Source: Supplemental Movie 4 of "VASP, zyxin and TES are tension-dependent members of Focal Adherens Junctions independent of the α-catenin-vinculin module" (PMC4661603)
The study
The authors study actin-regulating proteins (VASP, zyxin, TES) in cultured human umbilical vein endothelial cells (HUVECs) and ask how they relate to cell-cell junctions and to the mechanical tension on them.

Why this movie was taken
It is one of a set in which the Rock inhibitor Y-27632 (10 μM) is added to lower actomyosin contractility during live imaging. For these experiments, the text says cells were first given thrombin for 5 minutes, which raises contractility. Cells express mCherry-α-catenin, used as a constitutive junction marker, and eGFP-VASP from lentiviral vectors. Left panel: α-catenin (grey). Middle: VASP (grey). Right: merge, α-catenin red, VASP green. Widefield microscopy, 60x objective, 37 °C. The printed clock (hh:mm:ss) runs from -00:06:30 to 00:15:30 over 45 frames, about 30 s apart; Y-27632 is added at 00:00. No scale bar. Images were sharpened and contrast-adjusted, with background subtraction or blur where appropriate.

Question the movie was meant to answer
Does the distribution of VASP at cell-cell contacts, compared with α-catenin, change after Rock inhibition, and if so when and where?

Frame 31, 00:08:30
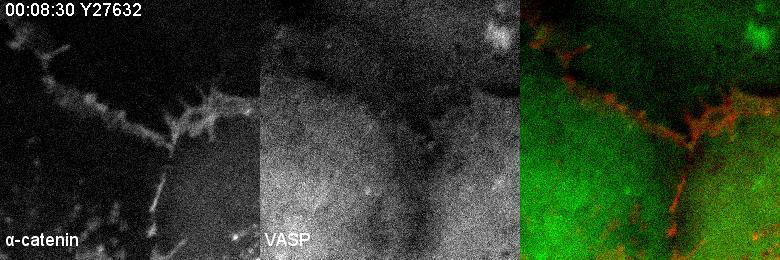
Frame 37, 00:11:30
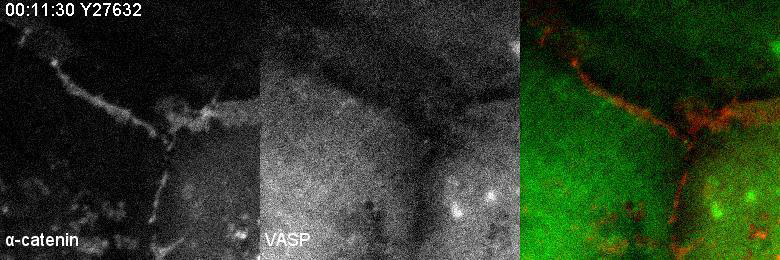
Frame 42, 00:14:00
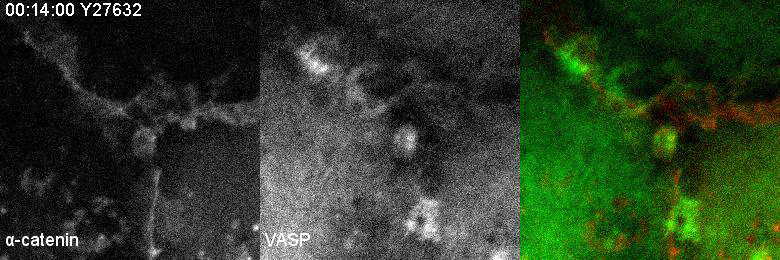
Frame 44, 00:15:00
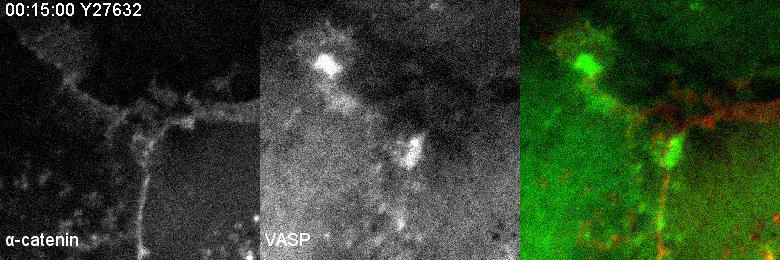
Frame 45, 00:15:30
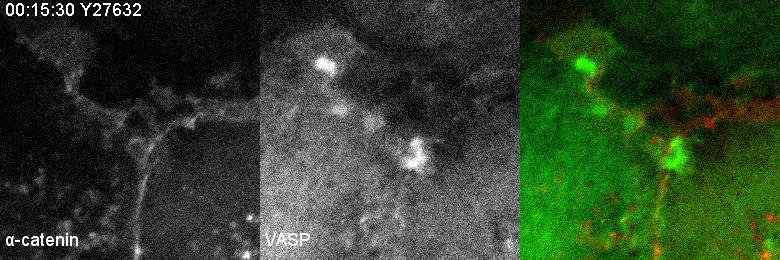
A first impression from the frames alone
Late, multi-site burst of VASP-rich protrusive patches after about 12 min of Rock inhibition. Seen: from about 2:00 to 11:30 VASP patches are few or isolated. From 12:30 onward several arise within about 2 min around all three cells, and some are brighter than any junctional VASP since the drug. Junctional VASP loss is nearly complete by 3:30, so the burst comes much later. Inference: a slow second phase, such as a rise in Rac or Arp2/3 activity, VASP freed from adhesions, or adaptation to lost tension. A local signal shared across cells is possible because the sites are in different cells. Drug removal of tension alone would not predict a 9 min delay.

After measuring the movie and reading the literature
Late VASP patches after Rock inhibition near corner
About 12 to 14 minutes after a drug relaxed the cells, VASP-rich patches came up at neighbouring spots around one three-cell corner, but similar patches occur before the drug and in untreated cells, the timing did not repeat in three other drug movies, and a possible role in mending broken contacts fitted only one of two breaks.

What could not be tested comes first. There is one VASP movie with Rock inhibitor, no vehicle control and no actin, Rac or Arp2/3 signal, so neither cause nor synchrony between cells can be judged.

What is seen: Rock inhibition strips VASP from the pulled contacts within about 3.5 min (junctional excess 13.4 to 2.8). After a trough at 5.5-7.5 min, VASP patches return, and between 12.0 and 13.5 min five spots switch on beside contacts around one corner. Focus, gain and frame continuity do not explain this.

It is less sudden and less shared than described. The right-cell patch exists from 9 min and drifts to the contact; an upper-right patch peaks at 8.5-9 min. The late peak, 152 grey levels, barely exceeds the 141 seen just after the drug. Away from contacts, patch area does not exceed its pre-drug range and falls to zero by 14.5 min, so the event is local to the contacts.

Nor is the delay shown to be a drug effect. None of three other Y-27632 movies repeats it: zyxin patches come at once, vinculin-marked protrusions within about 3 min and TES none. The proteins differ, so VASP-specific timing remains open. Soft VASP patches occur without Rock inhibitor, and the paper's Fig. 3D shows a rounded protrusion before any treatment.

A tempting reading was that VASP patches mend breaks in slackened contacts. Below the corner a break does close as a VASP patch arrives at 14 min. But further down the same contact a break closes at 13.0 min, one minute before VASP gets there, and an earlier one shrinks with almost no VASP. VASP was present at one of three closings, so repair is not supported as a rule.

The ordinary account is therefore favoured: VASP-bearing waves or junctional lamellipodia, fluctuating in a small field. Zyxin and VASP are known components of ventral actin waves, which blebbistatin raised in other cells; in HUVEC blebbistatin lowered lamellipodia and thrombin, used here as pretreatment, reduced them. Recovery from thrombin is thus another possibility.

The paper reports only the loss. Its plots end 9 min after drug, and by eye its '10 minutes' VASP still is the frame clocked 3:30 after drug.

Verdict: a real, local late rise in one movie, overstated in synchrony, probably ordinary. Several VASP fields with vehicle, thrombin-free and Arp2/3-inhibited controls would settle whether the timing means anything.

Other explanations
(a) Drug-timed second phase (delayed Rac rise, adaptation, VASP freed from adhesions), about 12 %. For: deep trough, then rise in junction-side patches. Against: 0 of 3 other drug movies share the delay; patches return from 8 min; freed VASP predicts early patches.
(b) Break-induced lamellipodia with VASP mending the contact, about 10 %. For: 1 closing coincides within a frame. Against: 2 of 3 closings without VASP, holes in the TES movie persist, upper-left patch on an existing plaque.
(c) Signal shared between cells, about 4 %. Sites adjoin one vertex, and the right-cell patch began 3 min earlier.
(d) Recovery from the thrombin pretreatment, about 5 %: HUVEC lamellipodia are reduced by thrombin, so activity might return with time whatever the inhibitor does. No control here.
(e) Focus, gain, bleed-through, dorsal ruffles, medium or light stress, about 4 %. Stable sharpness and grey level and no frame jump argue against the first two; widefield cannot separate dorsal from ventral and there is no vehicle control.

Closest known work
Nearest opened: PMC3206032 (passages). Ventral F-actin waves in U2OS and other cells recruit zyxin and VASP; blebbistatin raised wave frequency. Same: mobile VASP patches and waves. Differs: no endothelial junctions or Rock inhibitor.
PMC4320108 (passages): local lamellipodia are frequent in confluent HUVEC at baseline, thrombin reduces them, blebbistatin nearly abolishes them. Same cells and baseline activity; its blebbistatin result runs against a simple tension-release account.
PMC7815704 (passages): review of junction-associated lamellipodia; gaps or low VE-cadherin trigger Arp2/3 protrusions that close gaps. Same setting; no VASP or Rock inhibition in passages seen, and our breaks do not follow the rule consistently.
PMC3639391 (Martinelli 2013), not readable; title only, via a check: tension release signals ventral lamellipodia that heal micro-wounds. Possibly the nearest match.
PMC6119192, PMC5738342: abstracts only.
Left as new: only the description of VASP in such patches at one HUVEC corner late in Rock inhibition.

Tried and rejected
Contact-repair reading from the first version: tested on the whole vertical contact, came out 1 of 3, withdrawn as main point. Off-contact patch measure does not catch late patches that carry alpha-catenin, because its mask removes them, and missed the zyxin ring visible in a check, so it is not used as a negative for zyxin. VASP/alpha-catenin ratio reaches 2.34 but is contaminated by cytoplasm, red fading and mask thinning. Blob-opening measure mixes patches with junction streaks. Upper-right threshold failed as its quiet window held a patch. First script crashed. No formal tracking, no test of synchrony between cells.

